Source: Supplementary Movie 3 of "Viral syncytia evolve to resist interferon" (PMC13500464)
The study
The authors infect cultured cells with vesicular stomatitis virus whose own receptor gene was replaced by the SARS-CoV-2 spike gene (rVSV-S), and compare spike variants with and without interferon-β to study how infection spreads and whether infected cells fuse with neighbours.

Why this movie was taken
It is one of a set of four covering wild-type or R685S spike, each with or without interferon-β. Here Vero cells (monkey kidney line) were infected with rVSV-S R685S, which carries one amino acid change in the spike furin cleavage site, at a multiplicity of infection of 0.01, without interferon. Green is eGFP made from the viral genome, so it marks infected cells; uninfected cells are not labelled. Single panel, live wide-field imaging, 10x objective, one frame every 30 min. Recording began about 16 h after infection (18 h in the methods). The printed clock runs from 0:29:59 to 23:59:59 (the file description says 20 h). Scale bar 300 µm.

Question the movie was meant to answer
How do the number, size and shape of infected cells or groups of cells change over time with this spike variant when no interferon is added?

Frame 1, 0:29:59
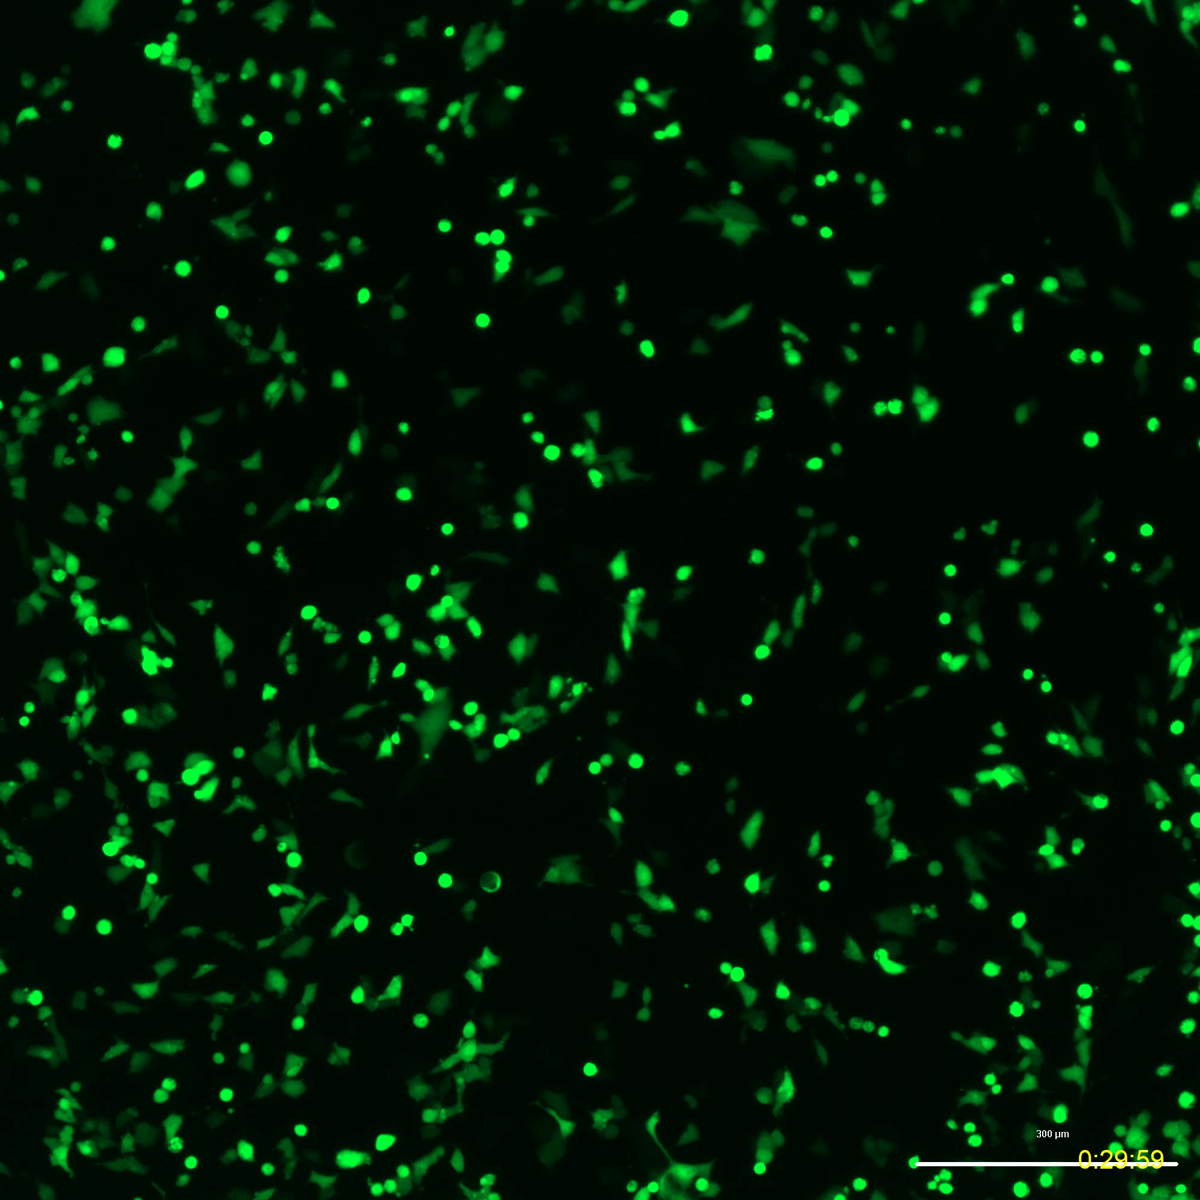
Vero cells are hosting a virus that enters through SARS-CoV-2 spike binding to ACE2. Once its envelope fuses with a cell membrane, the VSV polymerase copies the genome and transcribes its genes in the cytoplasm, so eGFP reports viral gene expression. New virions bud from the surface, while spike displayed there can also fuse a cell with its neighbours. Furin cleavage at S1/S2 primes spike for that fusion; R685S alters the site and would be expected to weaken it, leaving spread mainly to released particles. Vero cells cannot make their own type I interferon but respond to added interferon. With none given, the movie tests spread and fusion without that defence.

Infection is already well advanced: hundreds of cells express eGFP across the field, far more than an inoculum of 0.01 should infect directly, so progeny virus has probably already spread. Most are separate and single-cell sized. Dim, spread or spindle-shaped cells probably represent earlier infection, while bright, round cells about 15 µm across fit VSV's cytopathic rounding, which concentrates eGFP. A few broad patches could be small syncytia, large flat cells or touching neighbours. Dark areas may hold unlabelled uninfected cells or none.

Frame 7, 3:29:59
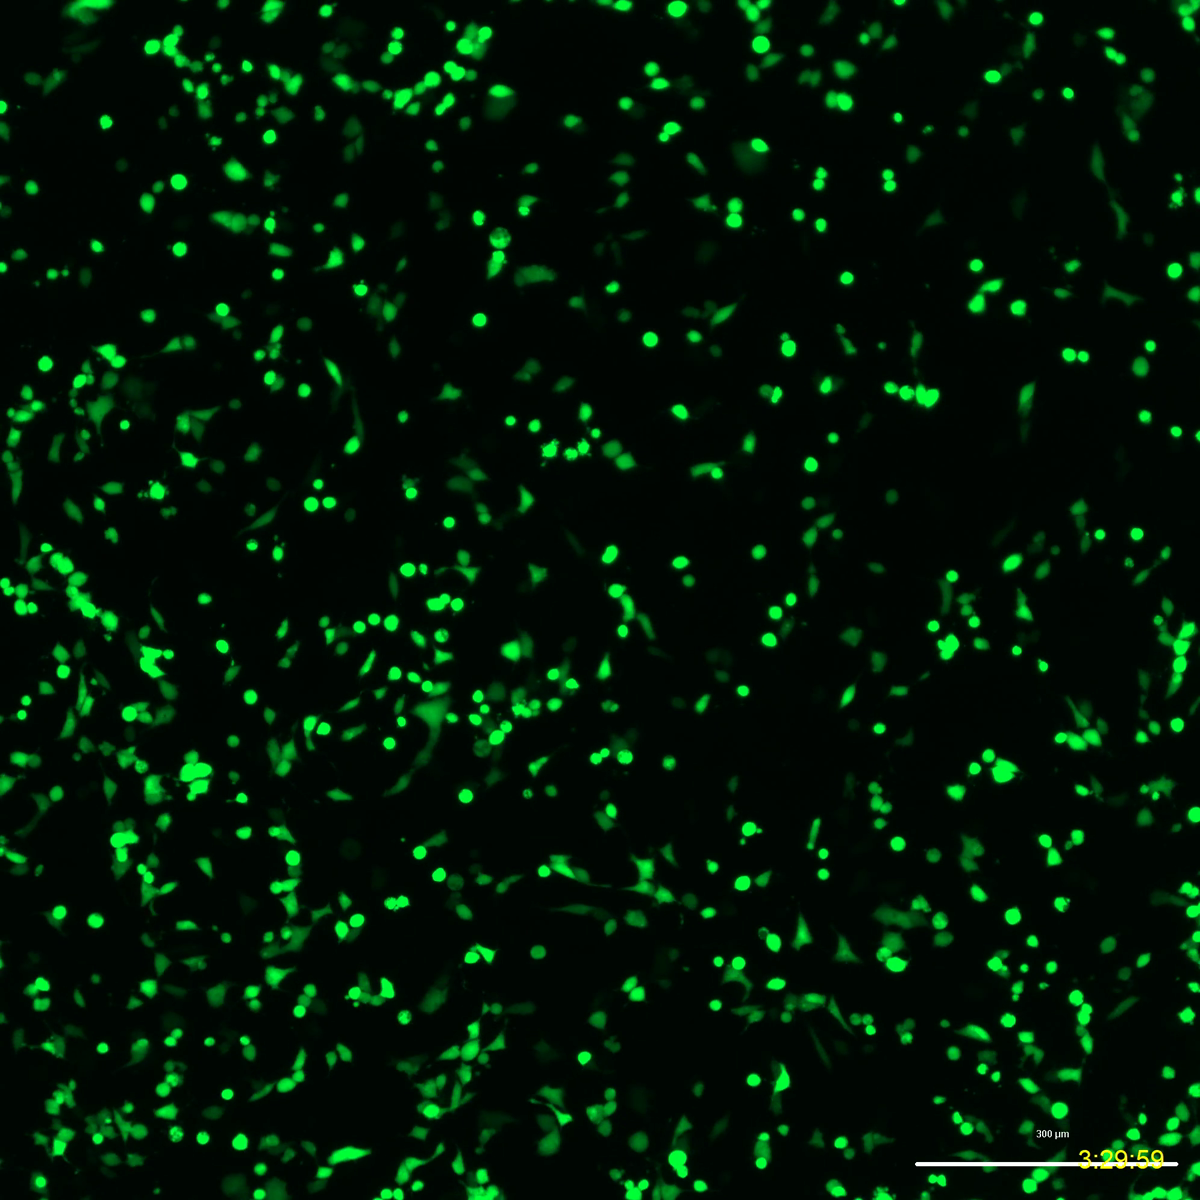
Infected cells are increasing in number while many move into VSV's late cytopathic stage. Countable infected bodies rise from about 570 to 730 in three hours, partly because cells too faint to see before now express eGFP. Over the same time many flat or spindle-shaped cells retract into compact, bright spheres, gradually rather than in a single wave. Known VSV biology offers a cause: matrix protein shuts down host gene expression and disturbs the cytoskeleton, so cells lose adhesion and pull in, concentrating their eGFP. Some retracting cells first break out in blebs: one flat cell in the upper field is lumpy at 1:00 and a smooth sphere by 1:30. Others split into smaller round pieces. One ring-like cell swells over about two hours, dims and is gone by the end, probably after its membrane failed and eGFP leaked out.

Two broad patches in the upper field give way to round cells beside still-flat neighbours, which favours touching cells there over stable syncytia. One large, branched patch persists. Its apparent tail is a faint strand present from the start that gains eGFP in place, probably a spindle-shaped neighbour in contact, although limited fusion could look the same. Overall, infection still looks mostly like individual cells, consistent with spread by released virus.

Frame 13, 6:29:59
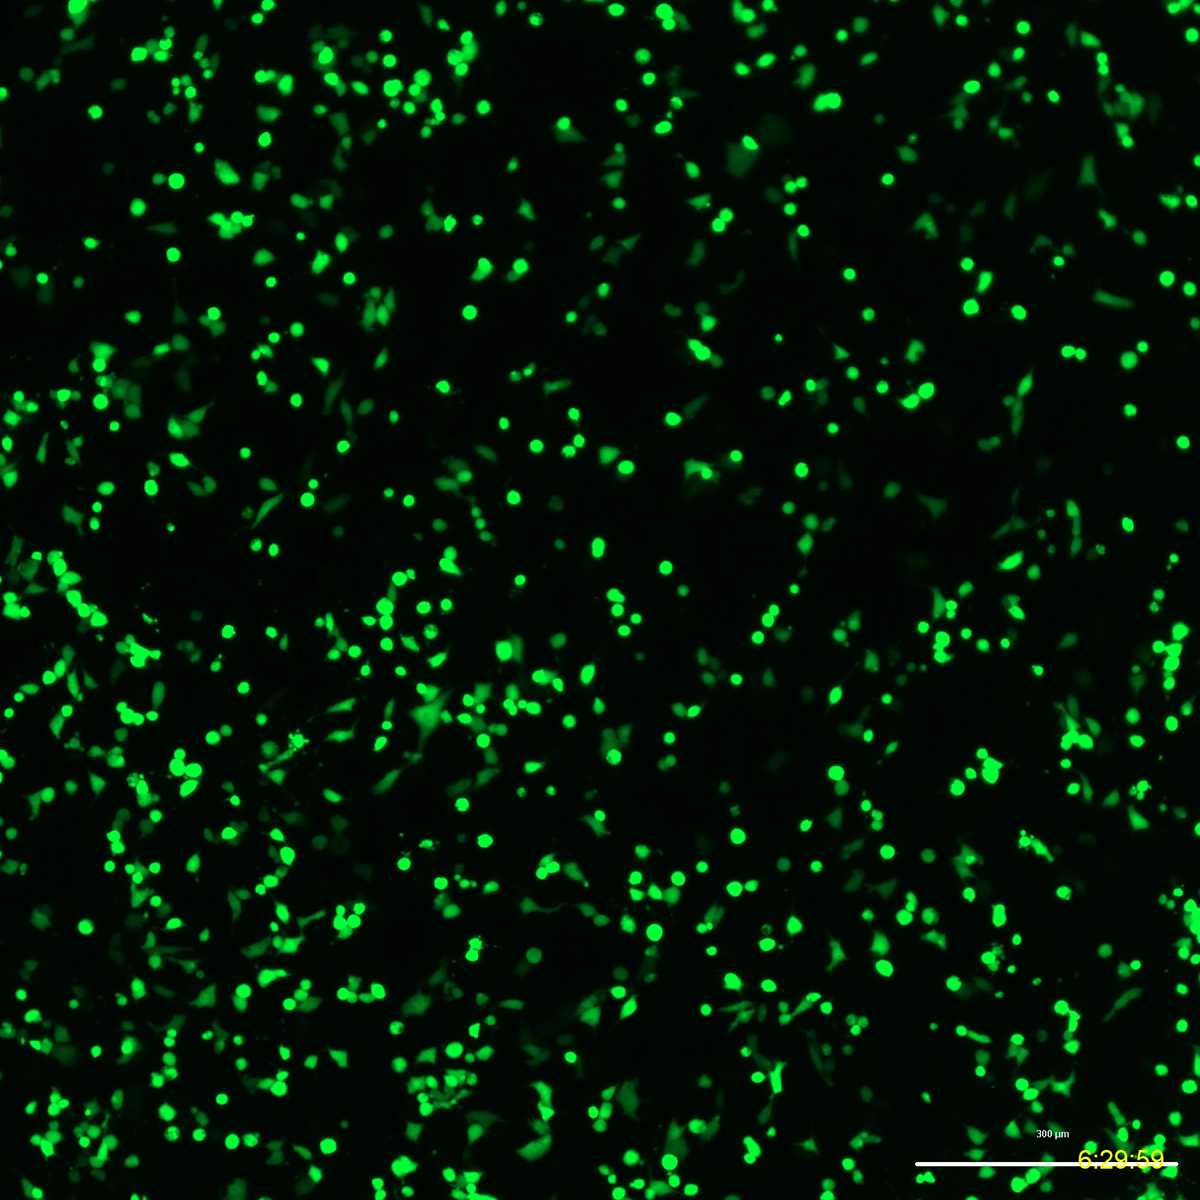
The infected Vero cells keep passing through VSV's cytopathic programme one by one, yet the infected population still expands: countable bodies rise from about 730 to 815, with new cells outnumbering those that disappear. More cells have rounded, and a strand of stretched cells below the centre has largely become separate spheres. Blebbing is often a brief step within that rounding rather than its sequel: near the centre a spread cell is covered in blebs at 4:30 and has become a smooth sphere by 5:00. Other cells bleb or fragment after they are already round, as one in the lower half does at 6:00. Both probably reflect actomyosin contraction as the cytoskeleton fails, perhaps with apoptosis, which eGFP does not report. Faint, spread cells persist, so newer infections still feed the pool.

Groups behave more like contacts than fusions. One compact, bright clump in the lower left loosens into distinct spheres, as touching cells would, though a syncytium could also break up as it dies. The branched patch remains, and its tail now ends in a distinct spindle-shaped body. Limited fusion remains possible there, but no spreading syncytium has formed, consistent with weak fusion by R685S spike.

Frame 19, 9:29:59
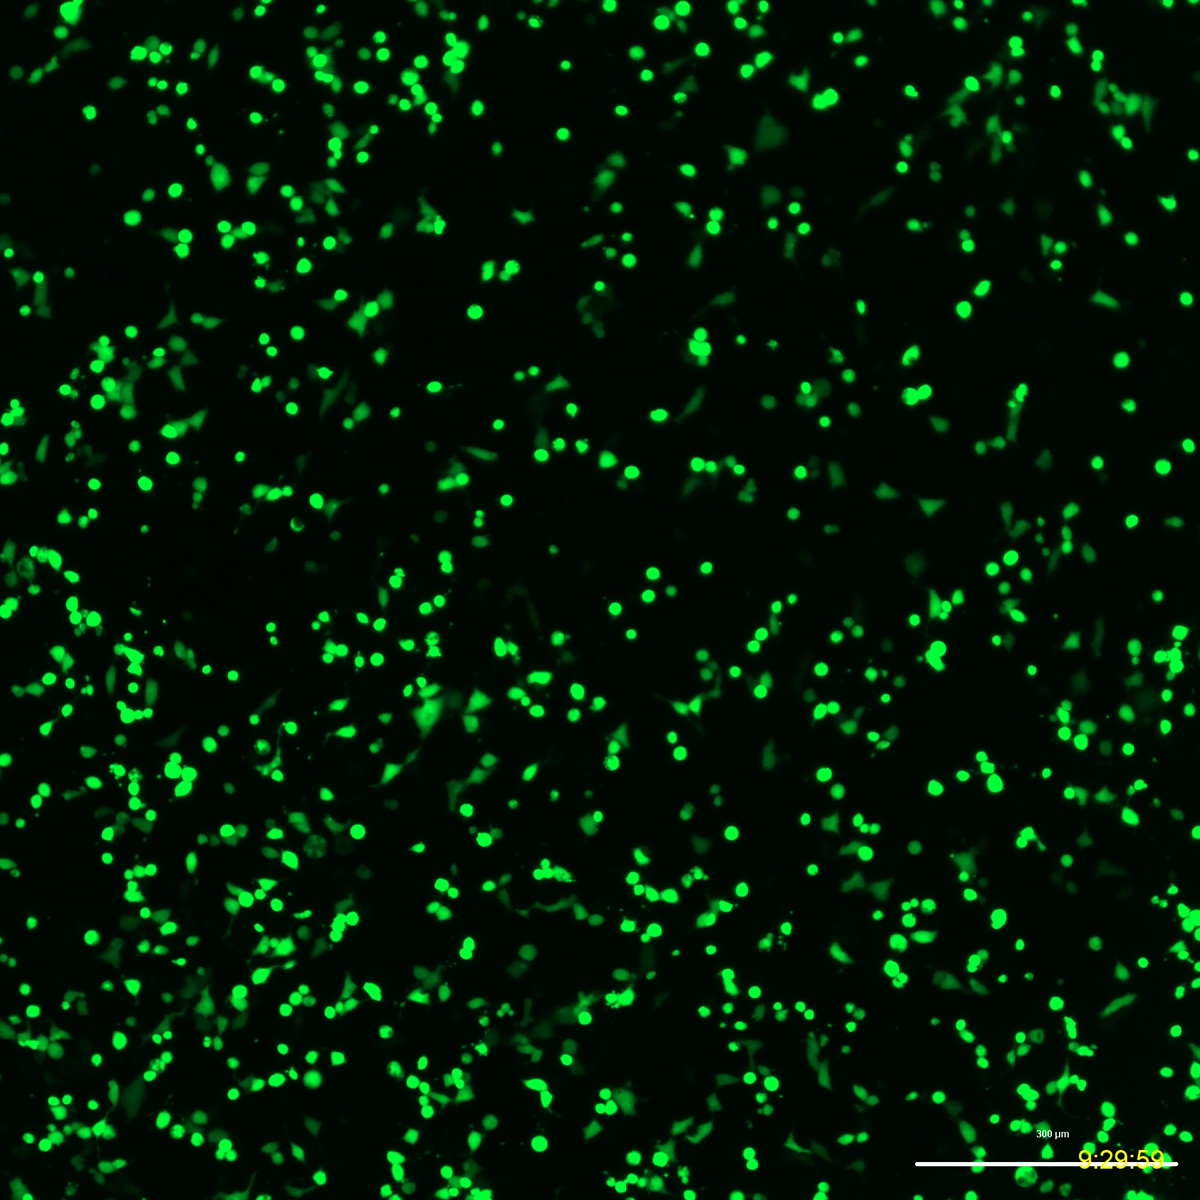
Newly infected Vero cells still enter the infected pool while older ones die, and net growth is slowing, with countable bodies rising only from about 815 to 870. Several flat or thin cells that were barely visible, including one right of centre and the stretched cell below the centre, gain eGFP gradually, as expected while viral transcription builds up. Meanwhile, some bright spheres fragment, and a few cells become ring-like or riddled with dark vacuoles, probably as their cytoplasm swells before the membrane fails.

Dying cells also seem to be losing their grip: a bright clump appears near the centre at about 7:00 and is gone half an hour later, probably a detached group drifting past rather than a rapid fusion event.

The branched patch neither enlarges nor clearly absorbs neighbours. Its tail has become a thin, beaded process leading to a brighter, angular cell body, which supports a separate neighbour reaching it; cytoplasmic eGFP alone cannot rule out a fused bridge. Elsewhere, infection remains mostly single-celled, still favouring spread by released virus.

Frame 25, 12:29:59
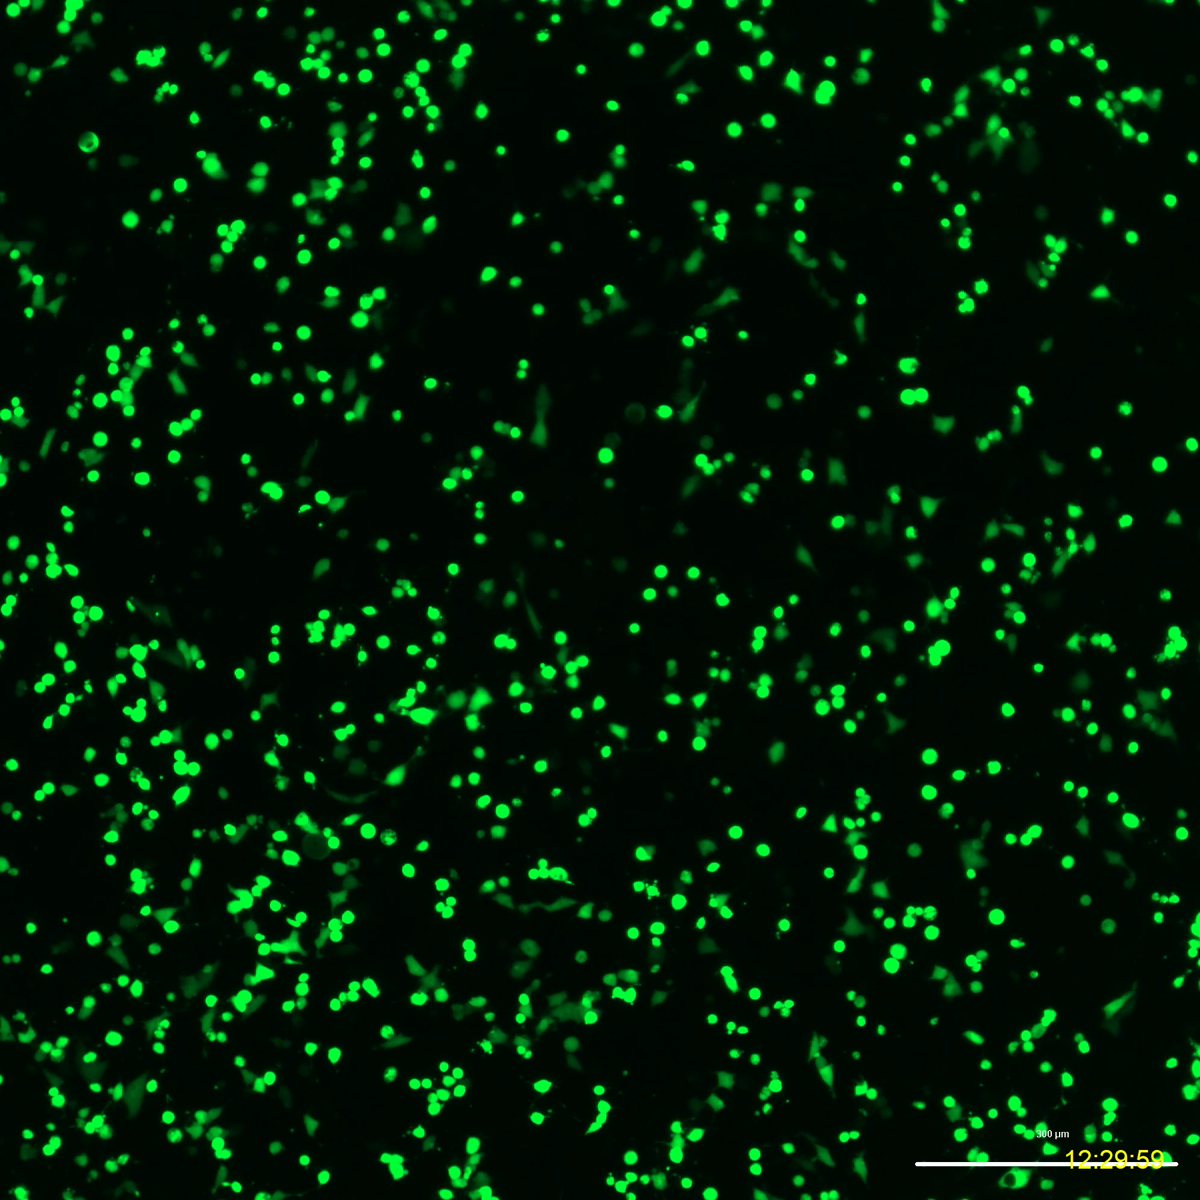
The one candidate for a sizeable syncytium, the branched patch left of centre, is collapsing rather than recruiting neighbours. Its broad body shrinks to a compact, bright remnant, and its tail now shows as a separate bright cell and a thin, curved cell. This favours neighbouring cells rounding up individually, although a small syncytium could retract and break apart the same way as it dies.

Elsewhere, turnover continues with little net rise, countable bodies going from about 870 to 890. Several faint, spread cells, including spindle-shaped ones near the centre, gain eGFP gradually, so viral gene expression is still building in newer infections. At the other end, the vacuole-riddled cell in the lower left swells over three hours into a smooth, very dim disc, supporting swelling followed by eGFP leakage. Large round bodies also appear suddenly with no precursor in place, including a hollow one near the upper left from 12:00. They are probably detached dying cells drifting in, so they are not evidence of sudden fusion.

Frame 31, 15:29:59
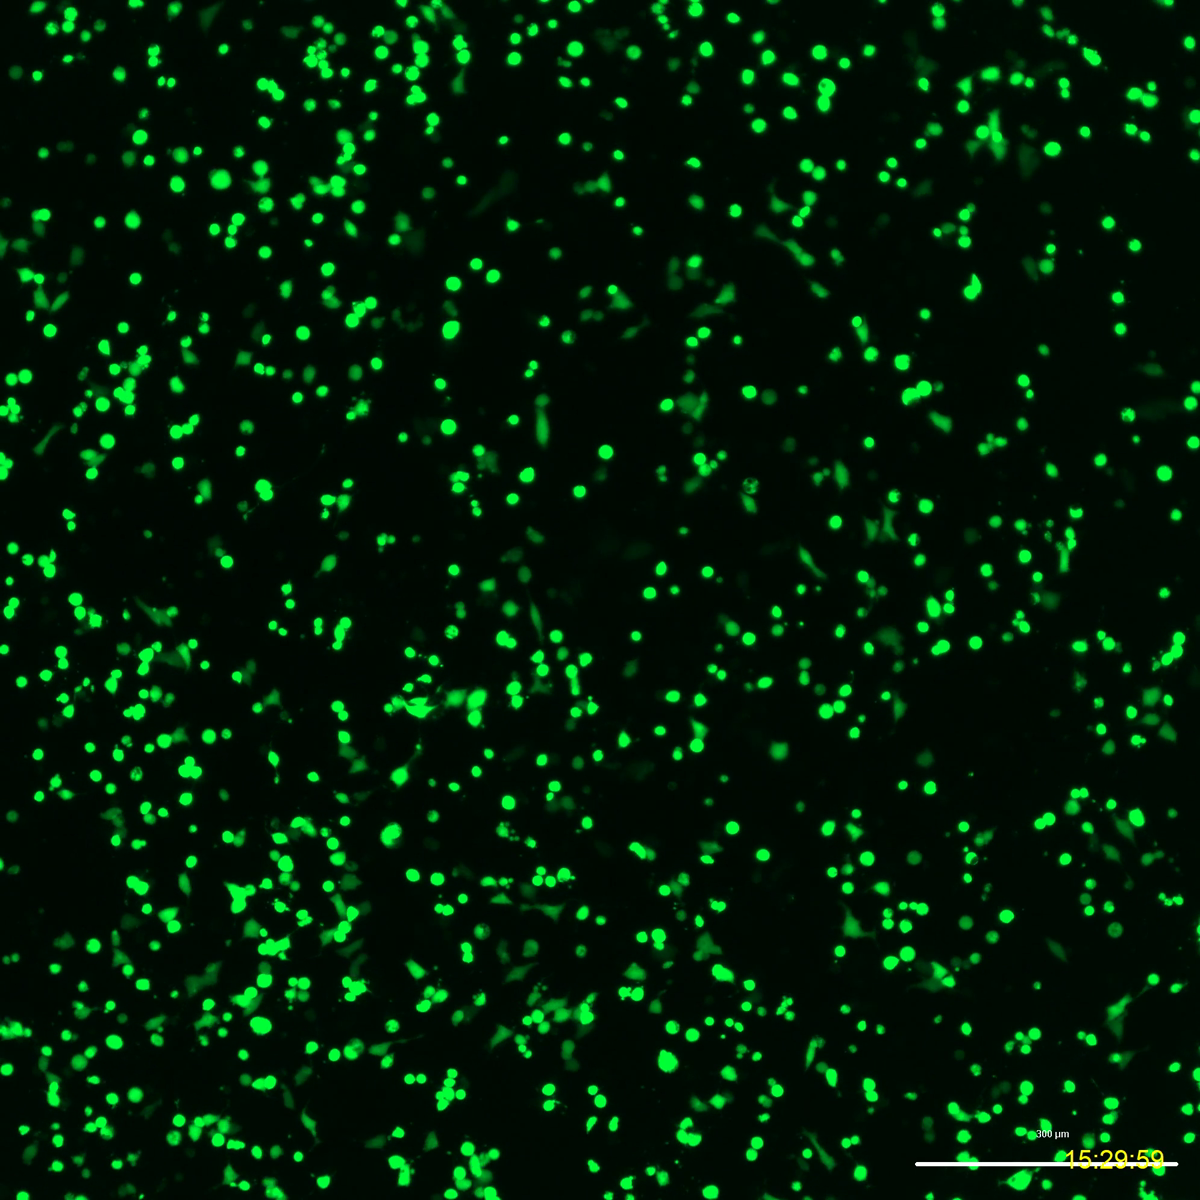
The infected Vero cells still turn over with a modest net gain, from about 890 to 940 countable bodies, as faint cells build up viral gene expression while late-stage cells detach or lose their eGFP. A chain of thin, stretched cells right of the upper centre brightens, and a spindle-shaped cell at lower right gains eGFP along its processes, both staying spread, as expected before cytopathic rounding.

At the other end, the very dim disc at lower left is gone by 14:30, supporting membrane failure and eGFP leakage as an endpoint. The hollow body near the upper left is gone by 13:00, an hour after it arrived, so it more probably drifted away. Another vacuole-riddled cell appears right of centre. Several bright spheres leave a patch in the right half, opening a darker gap, probably because rounded cells have lost adhesion; unlabelled cells could still lie there.

The branched patch's remnant persists beside bright neighbours without recruiting more, and its thin curved cell gives way to a small, bright body next to a dim, flat cell, so that strand probably held two neighbours. No growing syncytium appears, so spread by released virus still fits best, though small fusions cannot be excluded.

